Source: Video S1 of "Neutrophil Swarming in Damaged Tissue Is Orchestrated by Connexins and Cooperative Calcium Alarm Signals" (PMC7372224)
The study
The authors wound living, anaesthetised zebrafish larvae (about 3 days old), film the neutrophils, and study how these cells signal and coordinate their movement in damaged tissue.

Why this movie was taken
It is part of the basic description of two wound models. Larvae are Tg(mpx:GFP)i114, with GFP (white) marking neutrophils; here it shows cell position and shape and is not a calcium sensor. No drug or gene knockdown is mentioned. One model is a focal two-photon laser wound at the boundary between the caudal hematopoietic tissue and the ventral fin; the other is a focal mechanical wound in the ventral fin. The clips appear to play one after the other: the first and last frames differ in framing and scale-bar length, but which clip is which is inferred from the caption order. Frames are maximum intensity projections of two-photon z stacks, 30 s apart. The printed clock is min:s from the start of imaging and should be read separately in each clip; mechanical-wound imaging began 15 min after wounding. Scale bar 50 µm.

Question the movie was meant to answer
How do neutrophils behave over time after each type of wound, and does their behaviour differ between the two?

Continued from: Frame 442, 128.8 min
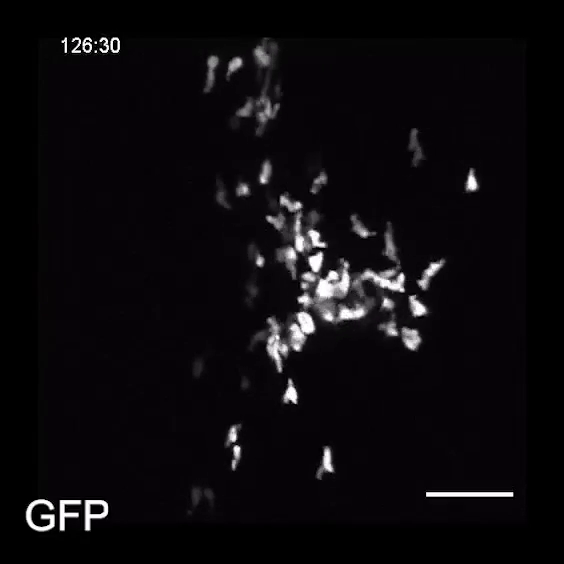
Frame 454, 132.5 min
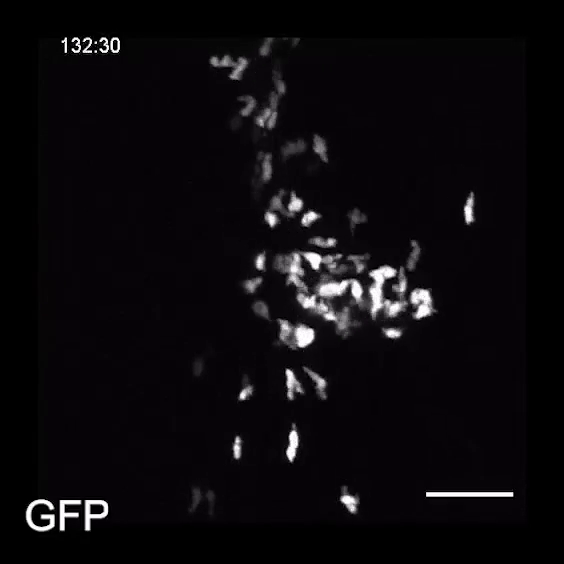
The mechanical-wound cluster keeps trading neutrophils, and more now visibly leave while others come in. On the fin, two dim cells pass within about 20 µm of each other going opposite ways. One crawls about 60 µm in 6 min (10 µm/min) to the cluster's fin-side edge, while the other travels about 50 µm away, toward the niche border. Along the niche, a cell moves nearly 30 µm wound-ward while a bright one leaves the cluster's margin, elongates and covers about 40 µm the other way between 128:30 and 132:30; two more separate behind it.

Such opposed paths are hard to explain by one shared gradient. Cells probably differ in responsiveness, perhaps through receptor desensitisation, so the fin-ward returns I noted do not show renewed attraction for all.

Meanwhile the fin-end stragglers bunch and rejoin the mass, which packs tightly until about 129:30, then opens into separate cells. The GFP-positive area around the wound stays near its highest level, so arrivals still balance losses: retention may be weakening locally, but the cluster is turning over rather than resolving.

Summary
Wound cues draw neutrophils from the larval tail niche, and contact, local signals and perhaps LTB4 relay hold them near damage. Times are printed clocks. In the laser clip, the first neutrophil enters the marked wound by about 04:00 and others arrive from both lengthwise directions by 13:00. More converge at about 7 µm/min and merge into a mass about 50 µm long. GFP-positive area in the wound reaches half its plateau by about 18:00, changes little after about 41:30, and the cluster remains through 59:30. Many reservoir cells never respond.

In the mechanical clip, whose clock starts 15 min after injury, groups already sit near the wound at the start. By 14:30 they form a dense knot, which tightens until about 37:00, loosens by 67:30, repacks by 75:30–87:00, briefly surrounds a gap at 91:00, and then becomes a band along the wound margin. Its two parts merge by 102:00–105:00. Cells that leave often come back, as at 62:30–77:30. GFP-positive area around the wound roughly doubles between about 57:00 and 125:00, so the cluster gains cells even while it exchanges them. At 132:30 it is open, with separate cells, but unresolved.

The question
The movie answers this partly. After both wounds, neutrophils migrate directionally, gather and stay, which is swarm-like: compare 13:00 with 54:00 in the first clip, and 18:30 with 109:30 and 132:30 in the second. The clusters differ in place: after laser damage the cells pack inside the marked wound, whereas after mechanical damage they pack beside its tip and upper margin, with none visible in the marked wedge, perhaps because tissue is missing there. They also differ over time. The laser cluster builds over about 30–40 min, then stays compact. The mechanical cluster is dense by 14:30, then reshapes, exchanges cells and grows again after an hour. The time difference cannot be assigned to wound type: there is one larva per wound, the laser clip ends at 59:30, about when the second rise starts in the other larva, and the imaging windows differ. Without LTB4 or calcium readouts, swarm signalling is also unproven.

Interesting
1. Neighbouring neutrophils travel in opposite directions, as at 102:00–109:30 and 126:30–132:30. They may differ in receptor desensitisation or follow competing cues. In mice, GRK2-driven desensitisation mainly makes swarming neutrophils stop (PMC9038224), so it need not explain reversal. I am fairly sure of the opposed traffic, less of individual identities. Photoconverting single cells, with and without GPCR-kinase loss, would test this.

2. The mechanical cluster repeatedly loosens and repacks (59:30–87:00 and 117:00–132:30), and departing cells turn back. Pulses of attractant, rounds of adhesion, or a retention signal such as Cxcl12–Cxcr4, which holds neutrophils at zebrafish wounds (PMC6684839), could drive this. The shape changes are clear, but any rhythm is a guess. Density could be measured in 3D alongside neutrophil calcium imaging, with LTB4 synthesis or Cxcr4 blocked.

3. A bright, compact, often rounded neutrophil at the niche edge stays within about 5 µm from 91:00 to about 118:30 while others stream past. A similar cell occupies nearly the same spot at 132:30, but it may be a replacement, since the first merges with neighbours in between. Pioneer neutrophils in tail-fin swarms are rounded and non-motile without being apoptotic (PMC8298094), though this cell settles long after the cluster forms. It could also be engulfing debris, anchoring others or dying, although neutrophils dying in a companion laser-wound movie swell into dim spheres. Confidence is low. A death marker plus a macrophage reporter, then ablating that cell, would separate these.

